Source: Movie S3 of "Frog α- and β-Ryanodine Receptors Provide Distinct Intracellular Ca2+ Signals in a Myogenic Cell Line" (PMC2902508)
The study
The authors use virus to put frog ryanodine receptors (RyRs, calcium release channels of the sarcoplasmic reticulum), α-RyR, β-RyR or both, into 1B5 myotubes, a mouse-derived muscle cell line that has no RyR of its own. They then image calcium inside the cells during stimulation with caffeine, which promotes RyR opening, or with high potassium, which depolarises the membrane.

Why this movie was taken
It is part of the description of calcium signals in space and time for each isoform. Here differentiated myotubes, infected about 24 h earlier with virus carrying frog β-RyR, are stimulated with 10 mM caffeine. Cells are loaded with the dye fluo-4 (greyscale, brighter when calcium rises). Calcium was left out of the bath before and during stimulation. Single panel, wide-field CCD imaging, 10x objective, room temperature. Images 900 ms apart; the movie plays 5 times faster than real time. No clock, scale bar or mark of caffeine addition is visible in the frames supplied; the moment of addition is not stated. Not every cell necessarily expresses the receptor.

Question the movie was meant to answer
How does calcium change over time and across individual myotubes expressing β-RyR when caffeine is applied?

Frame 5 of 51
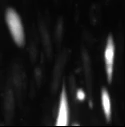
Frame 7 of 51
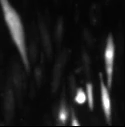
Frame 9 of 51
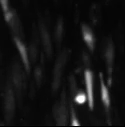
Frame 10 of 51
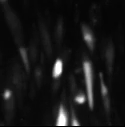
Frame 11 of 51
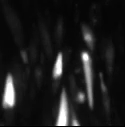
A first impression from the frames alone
Releases get longer with each repeat, although they still spread just as fast. Seen by eye, with omitted frames adding about one frame of error: the edge-cut myotube stays bright for roughly 2-3, then 5-6, 6-7 and 7 frames. The far myotube goes from about 3-4 to 6 to 7 frames, the leftmost from about 3-4 to 5 to 8, and the central from about 4 to 6. Spread in the edge-cut cell still takes about one interval. The largest myotube is an exception, at about 7 frames each time. The notes report longer pauses, but not longer pulses. A simple loss of SR calcium to calcium-free bath would be expected to shorten releases, and the shortest pulse follows the longest rest. Possible causes (inference): β-RyRs close later when luminal calcium or cytosolic feedback changes, SERCA or extrusion slows, or caffeine effects build up. Initiation and termination may be controlled separately.

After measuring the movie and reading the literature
Six of ten sites: calcium pulses lengthen
In one movie, 6 of 10 repeatedly firing muscle-cell sites, under caffeine and treated to carry the frog β calcium-release channel, had a last calcium pulse that clearly outlasted their first, mostly because the high-calcium plateau lasted longer; the cause was not tested.

The tests that would reveal a cause (store-calcium sensor, pump inhibition, bath calcium, low-affinity dye) cannot be run on this movie, and no second β-RyR movie exists. What follows is a description of one field.

Ten sites fire at least twice under caffeine. In six, the last pulse clearly outlasts the first. The edge-cut cell goes 2.05, 4.16, 5.01, 5.92 frames of 0.9 s, with the same trend in unsaturated pixels. The leftmost cell, site x38, the central and the lower-right cell lengthen at every repeat; the spindle cell lengthens once and then levels off. Four sites do not lengthen: the largest cell (3.82, 4.01, 3.61), site x80 over seven pulses, and the long strip and second edge cell, whose second pulses may be cut by washout near frame 47. Once the first pulse is set aside, three of six sites still lengthen.

Most of the added time is plateau: width at 80% of peak grows in 8 of 8 regions of the lengthening sites. But the fall also slows in 5 of 8, by 0.1-0.7 frame, and in the central cell this nearly matches the plateau gain. Rise slows in spindle and x38. Slower calcium removal is therefore not excluded.

The claim that spread stays as fast is not confirmed. In the edge-cut cell pulse 1 is simultaneous, and pulses 2-4 all take about one frame, the sampling limit. Spread widens in the leftmost, central and spindle cells and narrows in the largest.

A drift in the process that ends release is my leading guess (about 40%). x38 lengthens despite equal rests, and two sites that first fire long after caffeine arrives lengthen too. A special first exposure, refilling during longer rests, and still-rising caffeine each remain possible.

Onset maps repeat in four of the six lengthening sites, but not in the spindle or lower-right cells, nor between pulse 1 and later pulses of the edge-cut cell. So a stable route with a changing end is only a partial pattern.

The α-RyR movies show single sustained responses and cannot test it. The source text ties duration to caffeine dose. Its figures show, without comment, a second wave of about 10-11 s after a first of 6 s at 2 mM (Fig 4B) and some narrow-then-wide sequences (Fig 3B), with counterexamples in the same panel. Thin-to-broad spike changes are known for IP3-receptor oscillations. What remains new is a count and measurement of an uncommented feature.

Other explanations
1. First exposure is special (full store, caffeine arriving), later pulses roughly steady. For: spindle plateaus after pulse 2; biggest step is 1 to 2 in edge-cut, leftmost and spindle. Against: edge-cut, leftmost and x38 go on lengthening. About 15%; may add.
2. Longer rest gives more refilling. For: edge-cut gaps 3.2, 8.9, 12.0 precede widths 4.2, 5.0, 5.9; leftmost likewise. Against: x38 nearly equal gaps; largest cell no longer after 23 frames. About 15%.
3. Caffeine at the cells still rising. For: the paper says higher dose gives longer transients. Against: higher dose should also speed waves (Fig 4D), yet spread widens in leftmost and central; but it narrows in the largest cell, and pauses lengthen in only some sites. About 15%.
4. Slower SERCA or extrusion. For: fall slower in 5 of 8 regions, raised troughs. Against: fall faster in 3 of 8; plateau gain is larger in all 8. About 10%.
5. Camera clipping: excluded by unsaturated pixels. Dye compression of high calcium: untested, under 5%.
6. Movie artefact: under 2%, since cells with and without the change share the same frames.

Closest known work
Nearest: PMC2902508 (source, opened). Same cells and stimulus; Figs 3B and 4B display longer later pulses in some traces, uncommented. What is left as new: the pulse-by-pulse measurement in 10 sites, with 6 lengthening and 4 not.
PMC12341962 (passages opened): thin spikes give way to broad ones within one recording in HEK293 cells without STIM1/2. Same kind of change; differs in IP3 receptors, carbachol and 2 mM calcium bath, and its model needs membrane calcium flux for broad spikes.
PMC4701461 (passages opened): model of long-lasting cardiac sparks, duration set by termination; no pulse-by-pulse trend.
PMC5621672 (passages opened): separate start and stop thresholds for RyR2 release; no trend with repeats.
PMC4482644 (passages opened): caffeine-induced RyR1 oscillations with an ER sensor; frequency and threshold, not progressive duration.

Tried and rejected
Rejected: camera clipping; a law for all cells (4 of 10 against); equal spread in every pulse; preceding rest as sole cause; constant rise and fall (fall slower in 5 of 8 regions). The α-RyR movies could not serve as a test. Correlation with gap across sites was not formally tested: too few pulses.

